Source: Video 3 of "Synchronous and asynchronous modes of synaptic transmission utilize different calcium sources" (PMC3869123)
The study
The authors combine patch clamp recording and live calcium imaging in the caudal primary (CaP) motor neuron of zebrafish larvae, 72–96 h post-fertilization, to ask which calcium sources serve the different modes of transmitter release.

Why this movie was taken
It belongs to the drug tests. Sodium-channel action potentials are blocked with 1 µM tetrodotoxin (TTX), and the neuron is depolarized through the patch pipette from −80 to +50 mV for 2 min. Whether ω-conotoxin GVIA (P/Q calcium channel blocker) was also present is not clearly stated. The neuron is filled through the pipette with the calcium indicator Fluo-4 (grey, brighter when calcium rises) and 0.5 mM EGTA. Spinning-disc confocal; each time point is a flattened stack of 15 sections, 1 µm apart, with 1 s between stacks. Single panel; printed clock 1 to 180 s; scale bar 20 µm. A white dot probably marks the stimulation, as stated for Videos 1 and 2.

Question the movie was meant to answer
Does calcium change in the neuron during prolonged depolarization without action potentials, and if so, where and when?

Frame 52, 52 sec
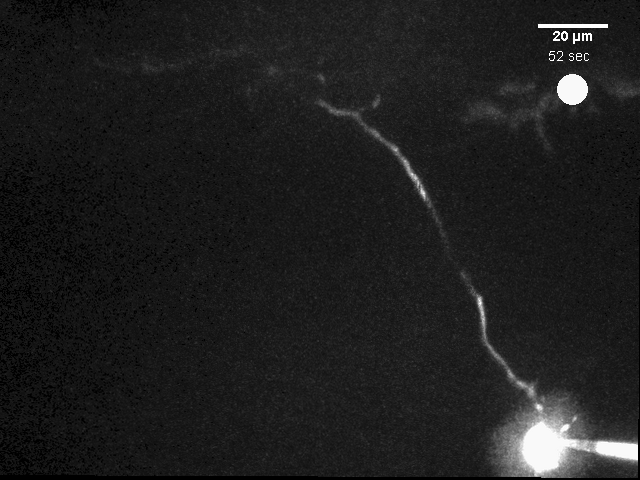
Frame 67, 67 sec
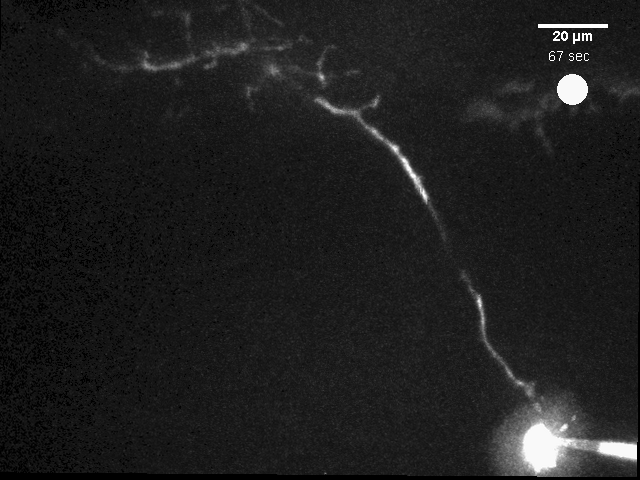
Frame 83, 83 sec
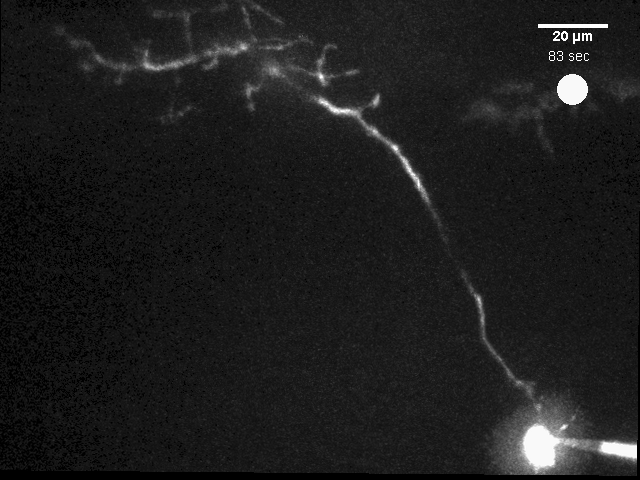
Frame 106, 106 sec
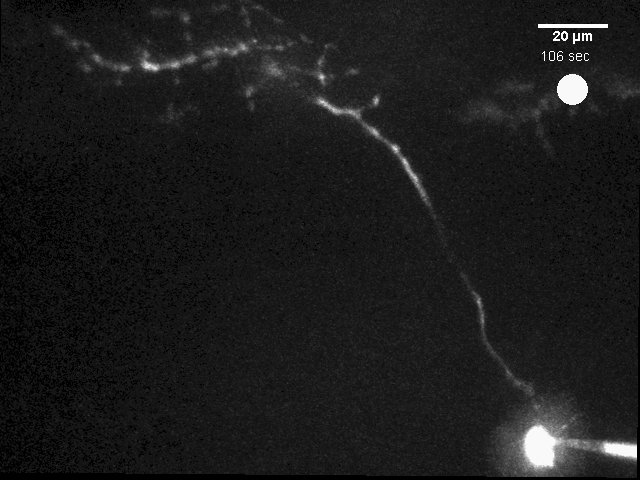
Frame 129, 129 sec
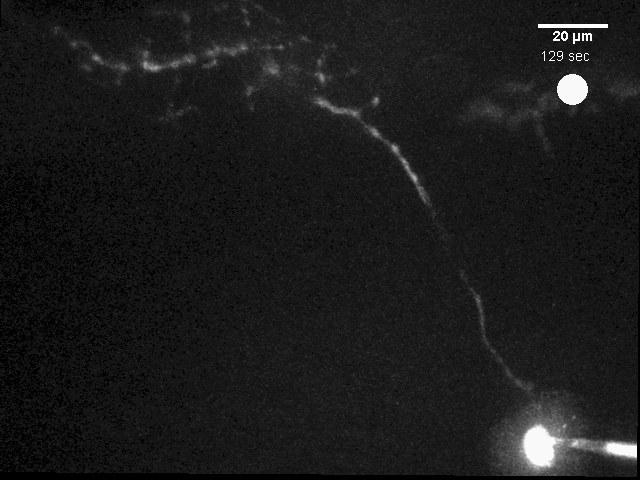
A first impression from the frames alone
A second, larger terminal calcium rise that appears to start in the distal shaft, not at the soma. Seen: Fluo-4 in the far branch crests near 70 and sags by about a quarter to 76-77. The last stretch of shaft jumps by about 40% at 72-76, and the arbor then climbs to about 1.7 times its first crest at 87-88, while the proximal axon only dims. Known: spikes are blocked by TTX, and regenerative release can be re-ignited where stores and residual calcium allow. Inference: the distal axon may hold its own initiation site, a second calcium source independent of the soma that the background does not predict. A local calcium-channel plateau in poorly clamped distal membrane is the main rival.

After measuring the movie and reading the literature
Second axon calcium wave starts away from soma
In one fish motor neuron held depolarized with sodium spikes blocked, a second and larger calcium wave is first clearly seen partway along the axon and follows the first by 16-19 seconds to the nerve endings, with no clear matching rise next to the cell body; the paper already plots and describes the double wave but does not say where the second one begins.

What could not be tested comes first: the movie has no reference dye channel, the soma is saturated, and no drug was applied that separates calcium channels from stores under TTX. The cause of the second wave is therefore open.

The rise itself is real, in one cell and one event. Calcium in the far branch falls by about a third from its first crest and then reaches about 1.8 times that crest at 87 s, while the last shaft segment rises by 40%. All eight side branches show two rises, though only two show a clear dip between them. Reference tissue stays flat.

The proposed starting place was wrong. The rise is a full second front, at 70 um by 59 s, 88 um by 65.5 s, 103 um by 73 s and the tip by 84 s. It trails the first by 16-19 s and is moving outward before the first fills the far branch, so it is not an echo from the terminals. In the first 30 um calcium declines; an added 20% step is detected in all three bins there, and 10% usually. After drift correction, marginal rises of 5-6% remain at 10-30 um, but at 70-71 s, too late to launch the front. A small rise at 30-43 um at 56-58 s also remains, and 43-69 um is too dim or noisy to time. The start is therefore bracketed only at about 30-75 um, where the first wave had also stalled from about 27 to 41 s.

In Video 4, the other TTX cell, the late sharp rise begins in distal shaft and arbor and runs back toward the soma. So second rises begin away from the soma in two of two cells, but the outward mid-axon pattern is seen in one of two. An earlier event in Video 4 began near the soma, and the cell may by then have been repolarized. Spiking, toxin-treated Video 2 shows one rise in five of five regions, as do Figures 5 and 7.

The paper's drug tests, in spiking toxin-treated fish, lean against stores and weakly toward calcium channels, with mixed results.

Most of this is in print. Figure 11B plots this recording with the double rise and no second rise near the soma, the text reports multiple and back-propagating signals, and the abstract names axon and branch points as sources. Left as new is only where and when this second wave starts, a modest point from one cell.

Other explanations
1) Second wave launched at or near the soma but weak there. For: small rise at 30-43 um at 56-58 s; soma saturated; steps of a few percent not excluded. Against: no 10-20% rise at 0-30 um; the faint candidates there come at 70-71 s, too late. About 20%.
2) Focus, dye or bleaching. Against: ordered fronts, flat reference tissue, and the same dip and rise in Fig 11B as dG/R. For: it is not stated whether the red fill was measured at each time point; shaft drift of about 1.4 px before frame 56. Under 5%.
3) Reflection from terminals: excluded in Video 3 by timing; under 3%.
Mechanisms, all untested here: calcium-channel plateau in poorly clamped axon (about 55%): mibefradil plus nickel and nimodipine reduced the signal, but nitrendipine, nifedipine, isradipine and SNX 482 did not. Store re-ignition, the reader's idea (about 25%): thapsigargin, 2-APB and xestospongin-C had no effect, ryanodine and ruthenium red variable. These drugs were tested in GVIA-treated fish firing spikes, not under TTX.

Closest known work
PMC3869123 (opened; Figures 5, 7, 11): same recording and double wave, general claim of axon and branch-point sources. Left as new: only where and when the second wave of Video 3 starts, and the first wave's stall. PMC9640570 (opened, passages): regenerative calcium spikes start at dendritic hot spots in PV interneurons and spread both ways; same idea of local starts, but dendritic, synaptically driven and in milliseconds. PMC6045568 (opened, passages): model of ryanodine-receptor waves in dendrites, about 1 um/ms when stable, some abortive; hundreds of times faster than here. Seven searches gave no other paper on paired calcium waves in a motor axon under TTX.

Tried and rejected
Cannot be run: sub-second scans of 30-75 um, a time-resolved reference dye, an unsaturated soma, channel or store block under TTX; the movie is single-channel. Rejected: start in the last shaft at frame 72 (front is at 77-90 um at 63-65 s); reflection from terminals. Not resolved: exact start (sigmoid fits at 57-69 um noisy and several amplitudes poorly constrained); order within distal shaft and arbor in Video 4. Went against: small rise at 30-43 um, marginal late rises at 10-30 um, near-soma event in Video 4 at 128 s, no second wave in Video 2. The end of depolarization is unmarked: the dot stays on to the last frame in both TTX movies although the Fig 11 bar ends at 120 s, so Video 4's events at 128 and 180 s may follow repolarization.

